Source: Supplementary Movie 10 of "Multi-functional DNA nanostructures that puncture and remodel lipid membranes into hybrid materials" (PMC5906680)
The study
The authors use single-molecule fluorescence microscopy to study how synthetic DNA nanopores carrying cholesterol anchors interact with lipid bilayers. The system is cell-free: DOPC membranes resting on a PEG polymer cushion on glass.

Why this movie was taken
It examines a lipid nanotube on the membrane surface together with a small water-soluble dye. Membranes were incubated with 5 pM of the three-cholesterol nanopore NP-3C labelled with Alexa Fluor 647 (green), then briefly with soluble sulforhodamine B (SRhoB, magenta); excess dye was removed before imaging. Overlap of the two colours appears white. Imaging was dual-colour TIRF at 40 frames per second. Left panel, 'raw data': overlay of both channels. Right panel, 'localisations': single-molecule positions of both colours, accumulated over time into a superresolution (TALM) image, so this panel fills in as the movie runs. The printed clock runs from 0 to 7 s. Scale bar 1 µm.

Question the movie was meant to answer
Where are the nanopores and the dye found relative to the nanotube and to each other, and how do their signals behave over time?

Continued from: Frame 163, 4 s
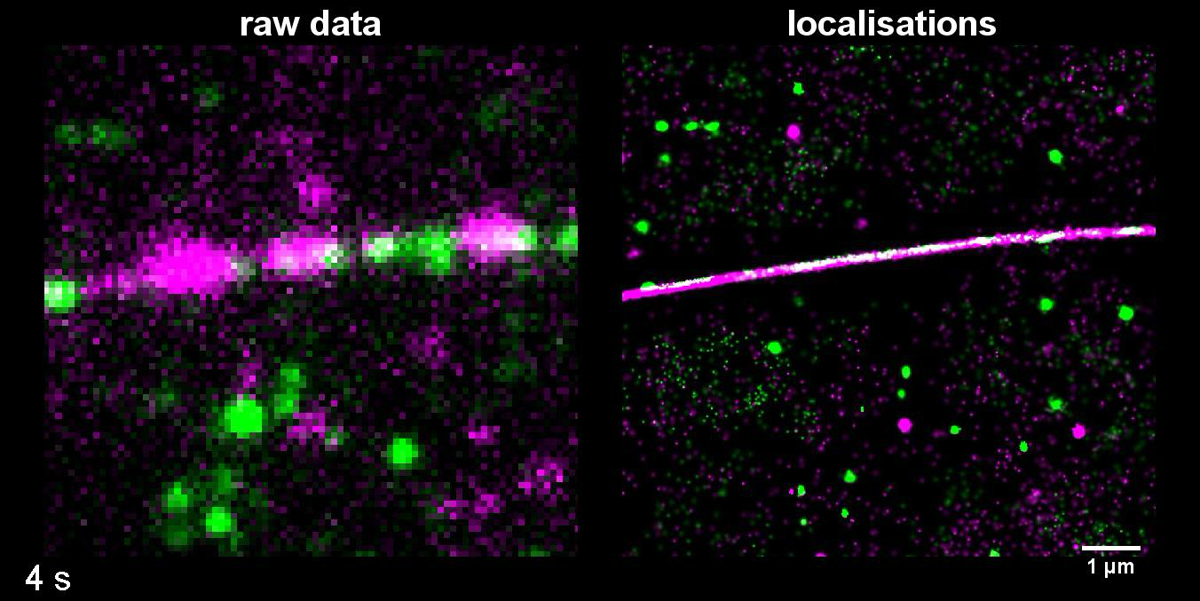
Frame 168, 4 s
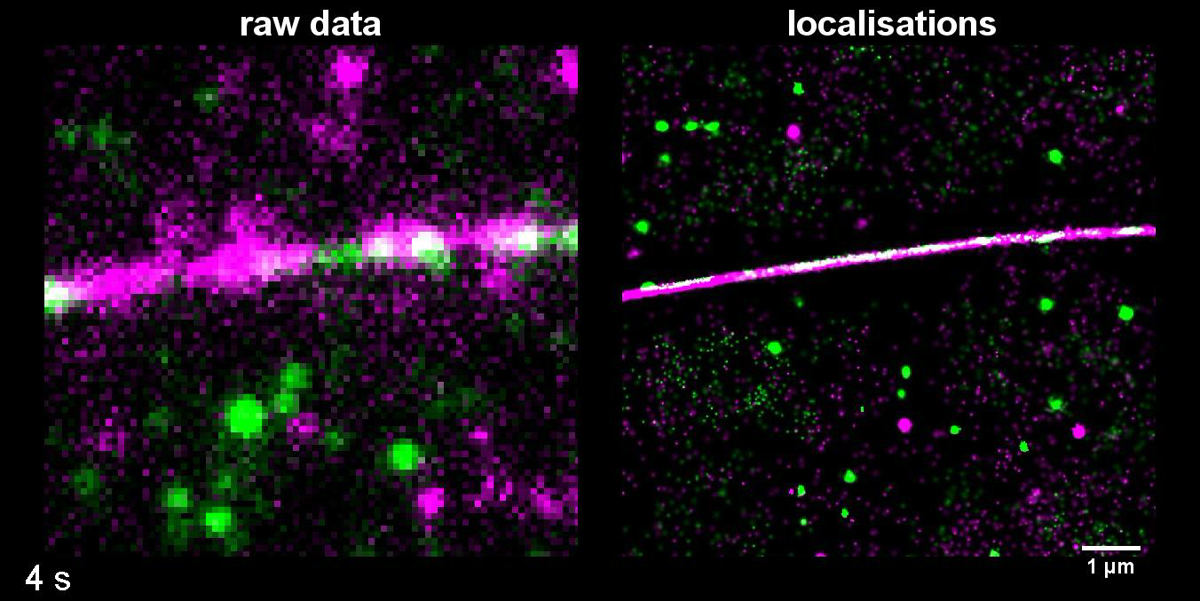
SRhoB refills the nanotube from its separate patches, then partly breaks up again, all within about 125 ms. The patches in the favoured half merge first, and dye reaches the bare near-end NP-3C. About 50 ms in, it forms a thin, almost continuous line. A gap then opens near that end and closes within about 25 ms, so it is no lasting barrier. The persistent NP-3C loses and regains dye, ending strongly overlapped without moving, while a short stretch beside it still shows mainly NP-3C.

Late on, diffuse SRhoB flanks the favoured half by several tenths of a micrometre, too far to be blur from the tube alone. This dye is probably adsorbed on the adjoining bilayer, either joining or leaving the tube; direction is unclear. My earlier picture of strict confinement to the axis was therefore too strong, although the accumulated line stays narrow.

On the flat bilayer, new dye spots appear away from visible pores, while the brightest pinned NP-3C remain largely bare, supporting adsorption to membrane or cushion without pores.

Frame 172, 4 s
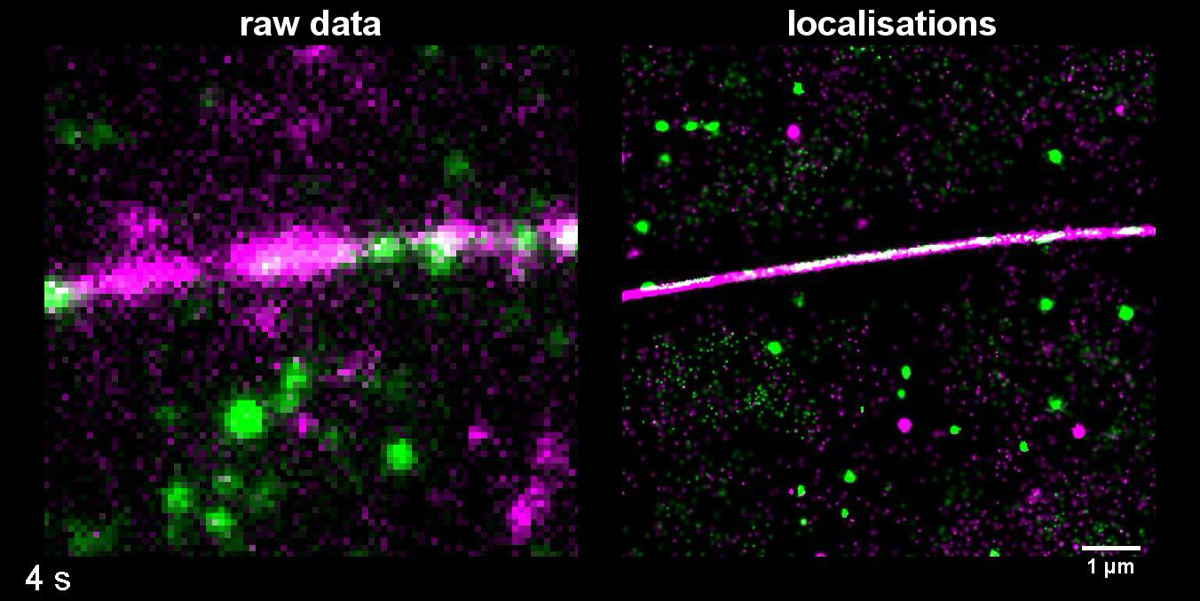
SRhoB briefly reoccupies the persistent NP-3C's half of the nanotube, then clears part of it, all within about 100 ms. It first covers most of the stretch towards the far end. In the last 25 ms step, it thins over roughly 1 µm between the favoured half and the persistent spot, exposing NP-3C there, while dye at the far end remains. The favoured half splits into two patches around a gap that opened one frame earlier. Dye therefore leaves neither end completely, and independent shuttling still explains the pattern better than pore-driven transport.

The diffuse dye flanking the favoured half largely disperses, leaving separate brief spots on either side, which supports mobile, adsorbed dye on the adjoining bilayer. Farther out, one dye spot wanders towards the tube in steps of 0.2–0.6 µm per frame, a lipid-like speed, then fades before reaching it. Dye also lingers over a patch already dense in accumulated dye positions, possibly a loosely retaining area. The pinned NP-3C stay put, largely without dye.

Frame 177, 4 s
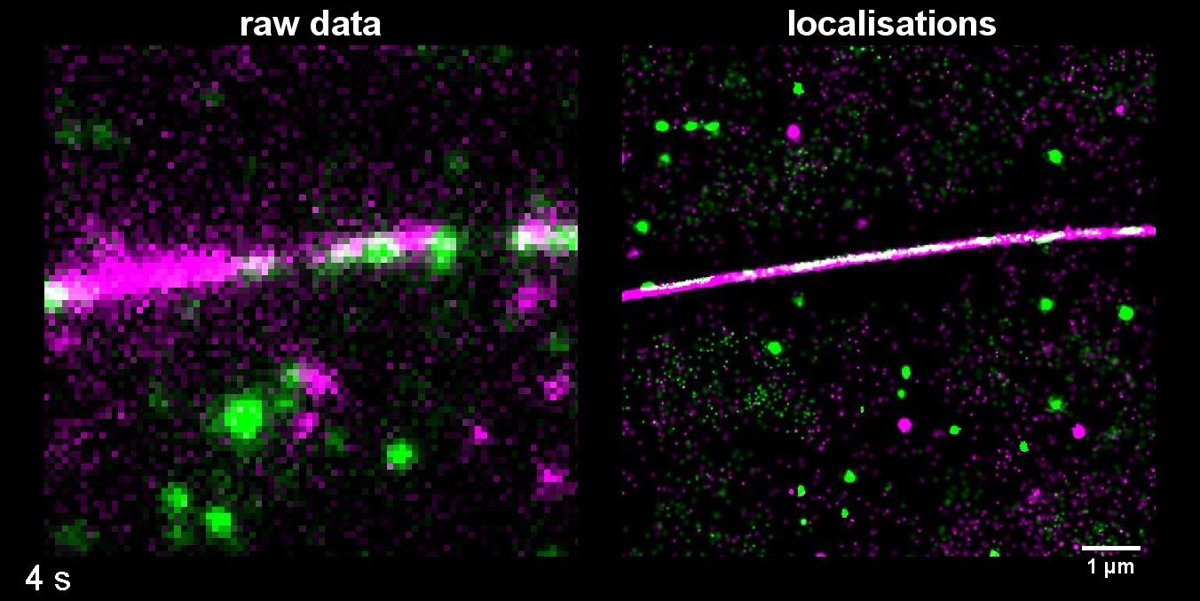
SRhoB redistributes past the persistent NP-3C in the nanotube, while the pore keeps its place. Dye overlaps that spot at first, then leaves it almost bare for about 75 ms despite sitting on both sides, and returns only to its edge at the end. Another NP-3C, under 1 µm away, does the opposite: almost bare at first, then overlapped while it shifts slightly. Dye in the favoured half joins up, splits and joins again, while the far end brightens and then thins. Neighbouring pores thus gain and lose dye independently, which fits a mobile dye passing them. A bare pore flanked by dye could also sit off the dye's path, on the adjoining bilayer.

On the flat bilayer, a dye signal wanders in steps of 0.2–0.6 µm and ends against one of the pair beside the brightest pore. If this is one molecule, it is probably lipid-adsorbed dye meeting a pinned pore. Two other dye spots stay fixed throughout, supporting stickier sites. Neither species shows clear net loss.

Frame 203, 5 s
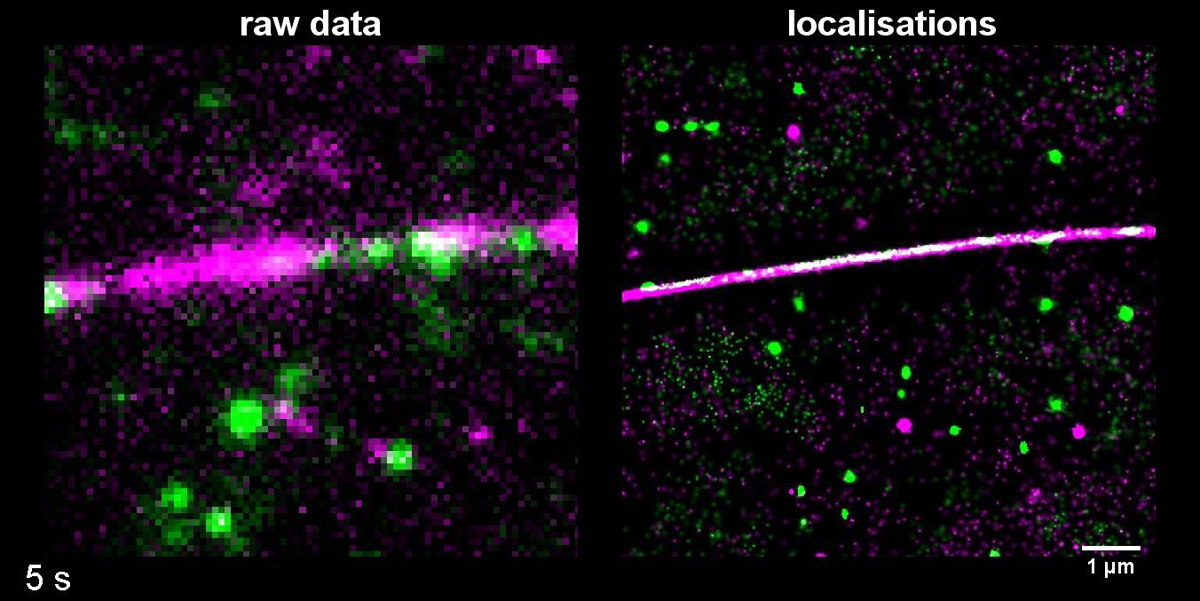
SRhoB again sweeps along the nanotube without clearing it. Dye first sits mainly in the favoured half, then gathers at the near end over about 0.3 s, leaving NP-3C nearly bare over some 2–3 µm farther in, while smaller dye patches stay in the far half. Within the next 100 ms the main dye patch lies about 1 µm inward and the near-end pore is largely bare. Dye then spreads over most of the tube. The persistent NP-3C is bare early, gains and loses dye more than once, and is strongly overlapped by the end, with its pinned part still in place. This reversal fits shuttling of retained dye, but whether in the lumen or on the wall stays open.

Off-axis dye flanks the favoured half early, lingers beside the near end, then mostly disappears, probably as adsorbed molecules disperse, desorb or bleach.

On the flat bilayer, the wandering dye that reached the pore pair is gone within about 100 ms, consistent with a brief contact. The two fixed dye spots recur where accumulated positions form compact clusters, supporting sticky sites. NP-3C positions also build up at one point about 0.5 µm from the tube, probably a pore held there.

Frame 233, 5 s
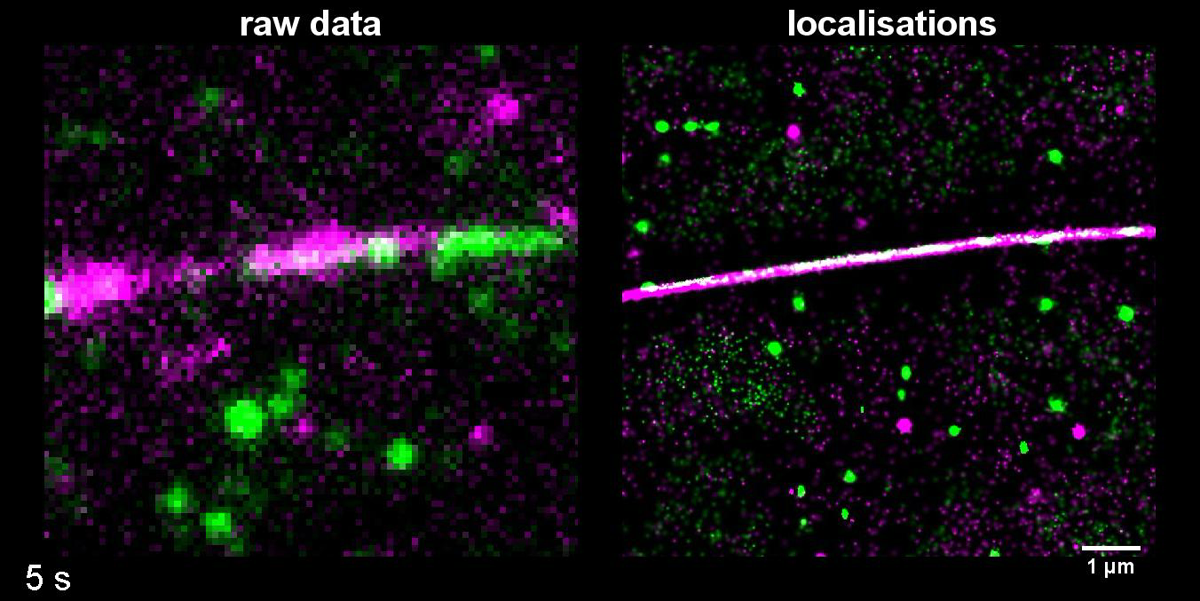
SRhoB keeps reaching the far half of the nanotube for most of this interval and thins there mainly in the last 0.3 s. Dye repeatedly leaves the persistent NP-3C and returns, even favouring the far end for a while and at one moment joining both halves almost continuously past that spot. It then shifts towards the near end, leaving one patch there, another farther in and only weak signal across roughly 1.5 µm between them. The favoured half therefore holds dye only on average, which fits random shuttling better than a fixed trap.

NP-3C rearranges as well. The bright pore on the axis leaves the persistent spot and moves outward by about 0.7 µm or more towards the pores there, so the pinned part beside the axis is left fainter. NP-3C alone now marks about 2 µm at the far end as a nearly continuous line, probably several pores diffusing fast enough to blur together. A neighbour nearer the middle, mainly bare at the start, ends overlapped by dye.

On the flat bilayer, SRhoB does not stay on any pinned pore. Off-axis dye appears at changing positions beside the tube and more than once joins it, compatible with exchange, though identity cannot be followed. The two fixed dye sites persist, and the dye shows no clear net loss.

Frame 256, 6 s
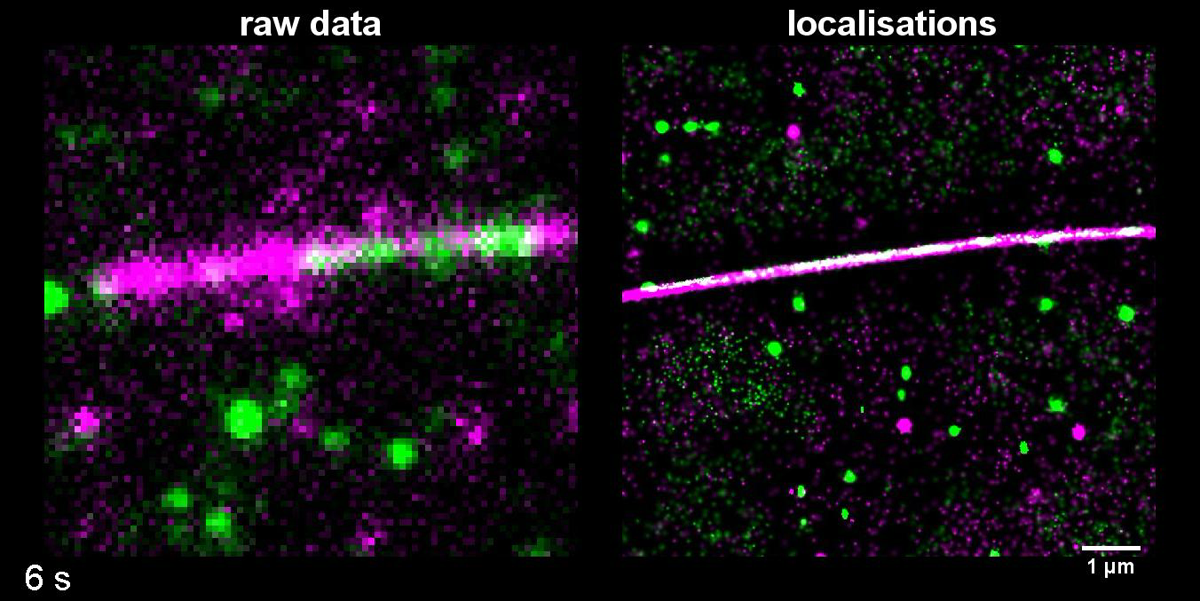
SRhoB returns to the far half of the nanotube, leaves much of it again and refills the gap in the favoured half, all within about half a second. Dye covers the far-half NP-3C in roughly 100 ms, then thins there while the two remaining patches join almost continuously. In the last 100 ms dye pulls inward from the near end, leaving that pore bare but in place, and spreads farther along the tube. The previous withdrawal was therefore a fluctuation, not loss.

A dye spot appears beside the near end and moves off over the flat bilayer, ending about 2 µm from the tube after some 0.3 s. If it is one molecule, that lipid-like pace suggests adsorbed dye, and its starting point makes escape from the tube plausible but unproven. The fixed dye beside the pore pair stays.

My use of the narrow accumulated line as evidence of confinement needs caution, because localisations are sparse right beside the tube, where its bright signal may hinder detection.

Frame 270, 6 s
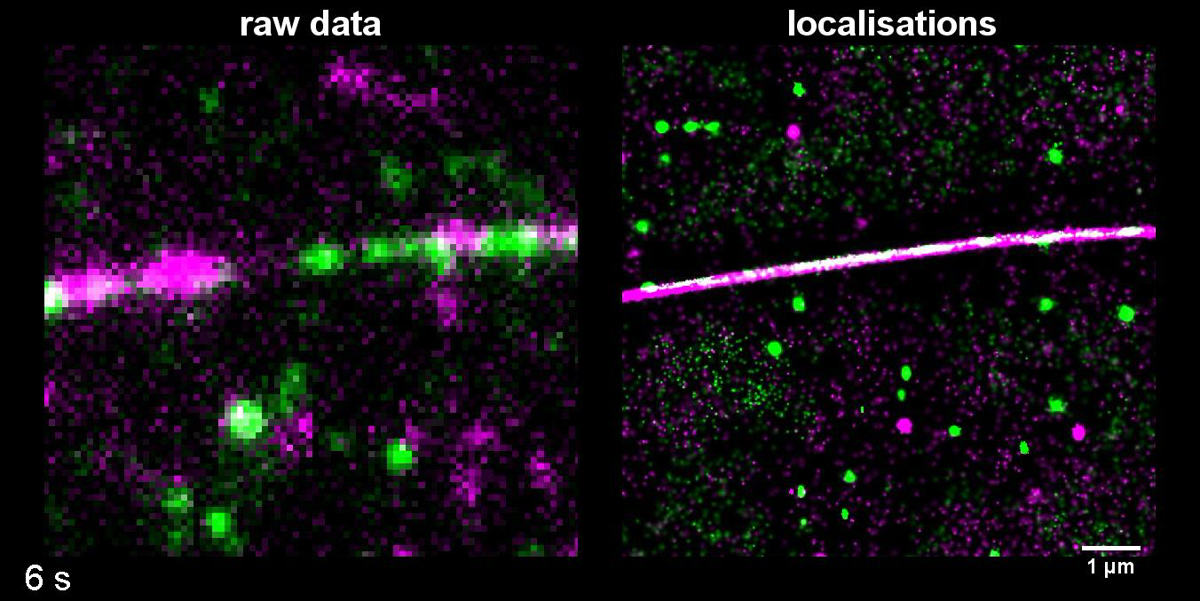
SRhoB shows its clearest sign yet of exchange between the nanotube and the flat bilayer. A lobe of dye joined to the favoured half reaches about 1 µm outward, shrinks back, then becomes a nearly separate patch beside the tube; about 75 ms later, dye streaks past the NP-3C pair and overlaps the brightest pinned pore, where some remains. One adsorbed molecule wandering from the tube could do this at lipid-like speed, but several molecules could too. At least some dye is therefore probably membrane-bound, which makes wall adsorption harder to dismiss, though a lumen pool remains possible.

Within the tube, dye retreats towards the near end over about 0.35 s. The NP-3C nearer the middle loses overlap and stays put, while dye near the off-axis persistent spot thins, then returns. The near-end pore is covered, bared and covered again, so passage continues.

A compact NP-3C signal above the far half becomes a faint arc, probably a mobile pore blurred by diffusion.

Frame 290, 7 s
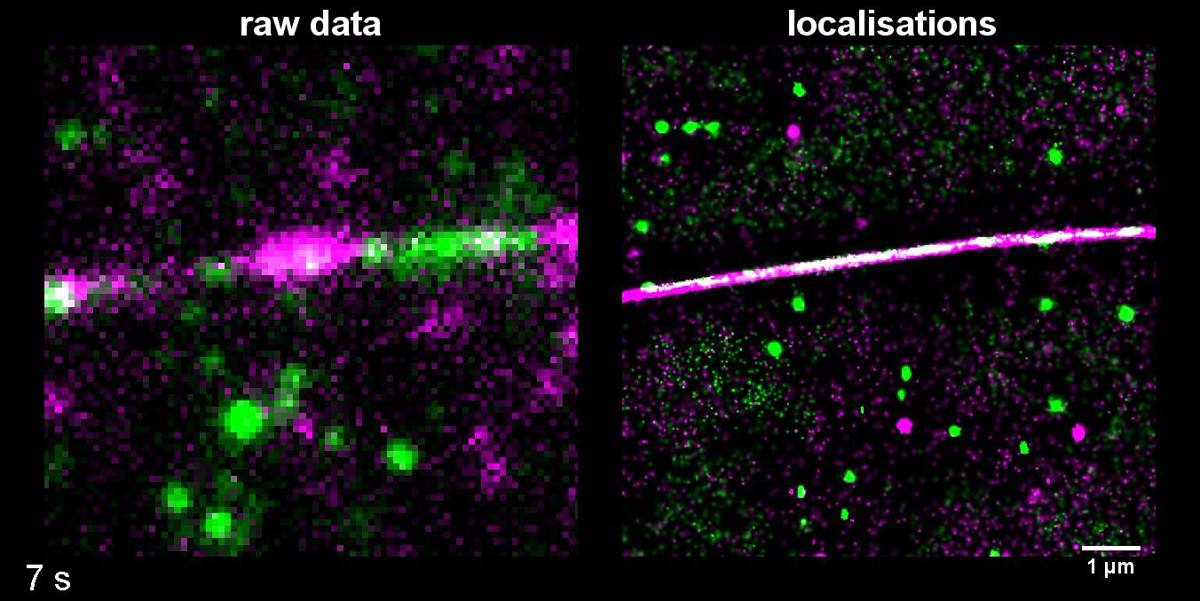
SRhoB crosses into the far half of the nanotube and comes back over about half a second, while NP-3C keeps much the same arrangement. Dye first packs towards the near end, then thins there and spreads almost continuously past the middle to the far end. It breaks into patches, leaves a gap, and finally gathers in a roughly 2 µm patch over a stretch that was partly empty about 75 ms earlier. The far half is then mainly NP-3C, with some dye at its far end. The near-end pore holds its place, and those nearer the middle shift only slightly. Pores and dye thus share the tube but move independently, and dye retention shows no clear decline.

On the flat bilayer, dye leaves the brightest pinned pore within 75 ms. Another dye spot lingers about 1 µm from a different pore, comes closer without merging, then goes. That suggests transient retention by membrane or cushion rather than pore binding. Faint NP-3C signals wander beside the far half, probably mobile pores. Lumen and wall pools remain unresolved, and dye passage through NP-3C is not shown.

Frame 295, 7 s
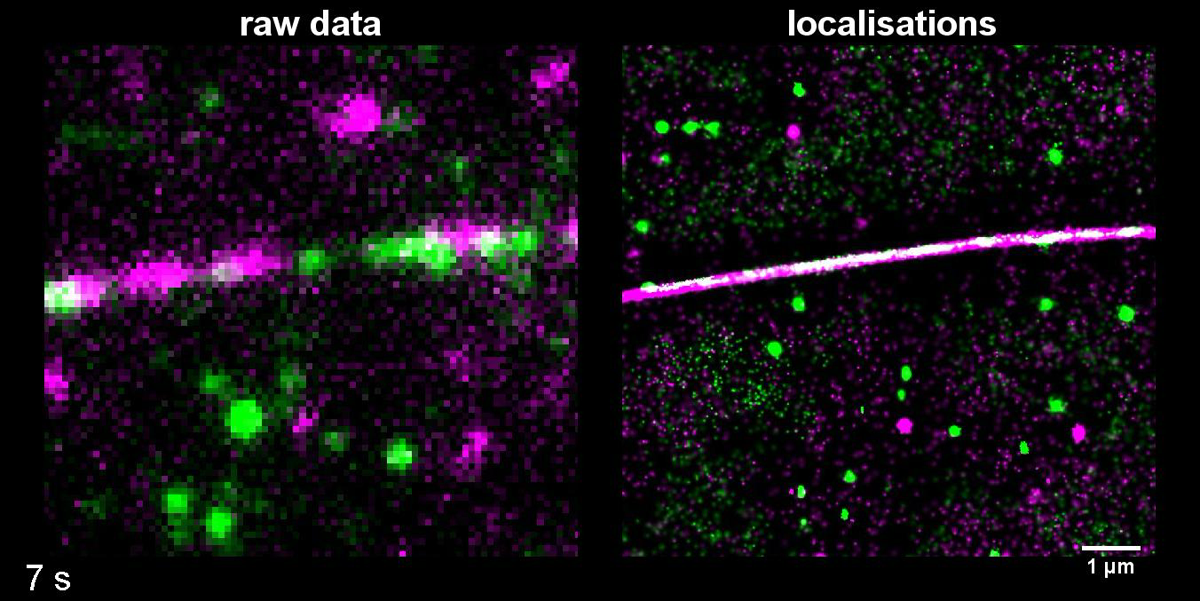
SRhoB spreads from one compact patch into both halves of the nanotube within 125 ms, while the larger NP-3C spots nearly hold position. For two frames most dye sits near the middle. It then shifts towards the near end, breaks into smaller patches and overlaps pores in the far half. One NP-3C inside the starting patch ends bare at much the same place, while another nearer the near end becomes covered, so dye passes pores rather than riding on them. The dye remains in the tube to the end without obvious loss.

On the flat bilayer, a dye signal moves outward from roughly 1.5 to 2.5 µm from the tube in about 100 ms and brightens. If it is one molecule, it is probably adsorbed and lipid-like in speed; a second spot nearby may have merged with it. The pinned pores and the dye fixed beside the pair persist. Retention and independent motion are therefore shown, but lumen filling and passage through NP-3C are not.

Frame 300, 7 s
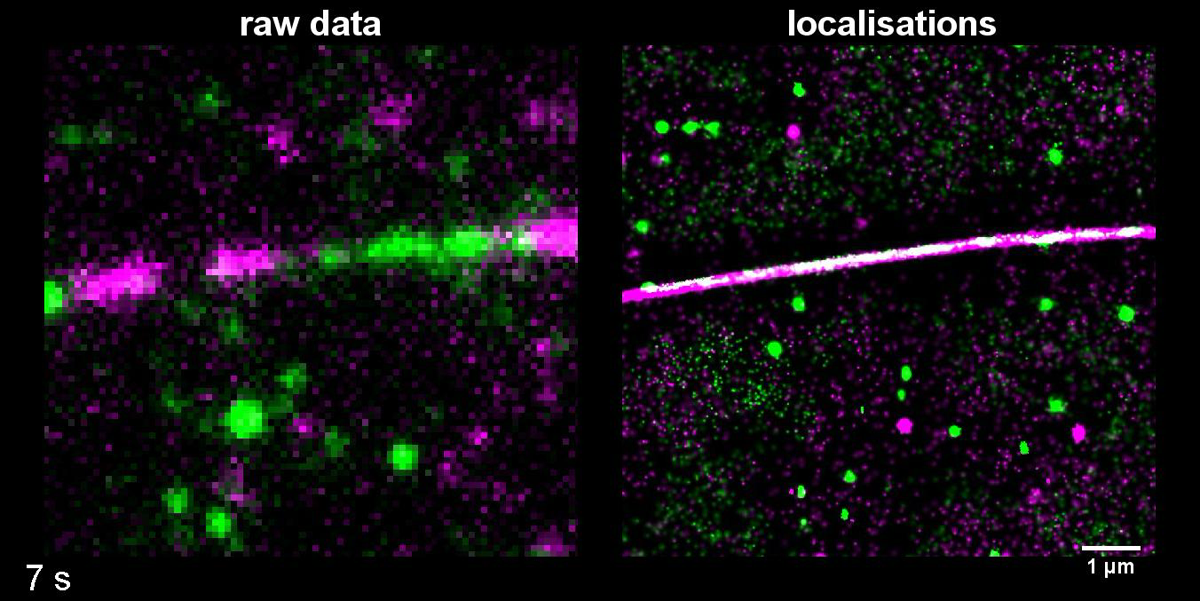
SRhoB draws outward in the far half of the nanotube while NP-3C stays behind. For about 50 ms dye overlaps the far-half pores. It then shifts roughly 1 µm to gather at the far end, leaving a stretch of about 2 µm showing mainly NP-3C. Meanwhile the near-end pore loses its dye and sits at the limit of view, and dye in the favoured half joins almost continuously, then splits around a gap. Dye thus keeps redistributing past the pores. The visible dye total is now the lowest so far, about a quarter below its average; because the dye is gathering where the tube leaves the field, molecules may have moved out of view, though desorption or bleaching could contribute.

On the flat bilayer, the bright dye signal that had moved outward separates into weaker spots, ending about 2 µm apart. This supports my suggestion that two adsorbed molecules had overlapped, so its earlier brightening was probably not one molecule. A faint NP-3C appears to move almost 1 µm from beside the brightest pinned pore towards the tube in 125 ms, probably a mobile, lipid-anchored pore. NP-3C can therefore be fast too, so mobility alone cannot place the dye in the lumen.

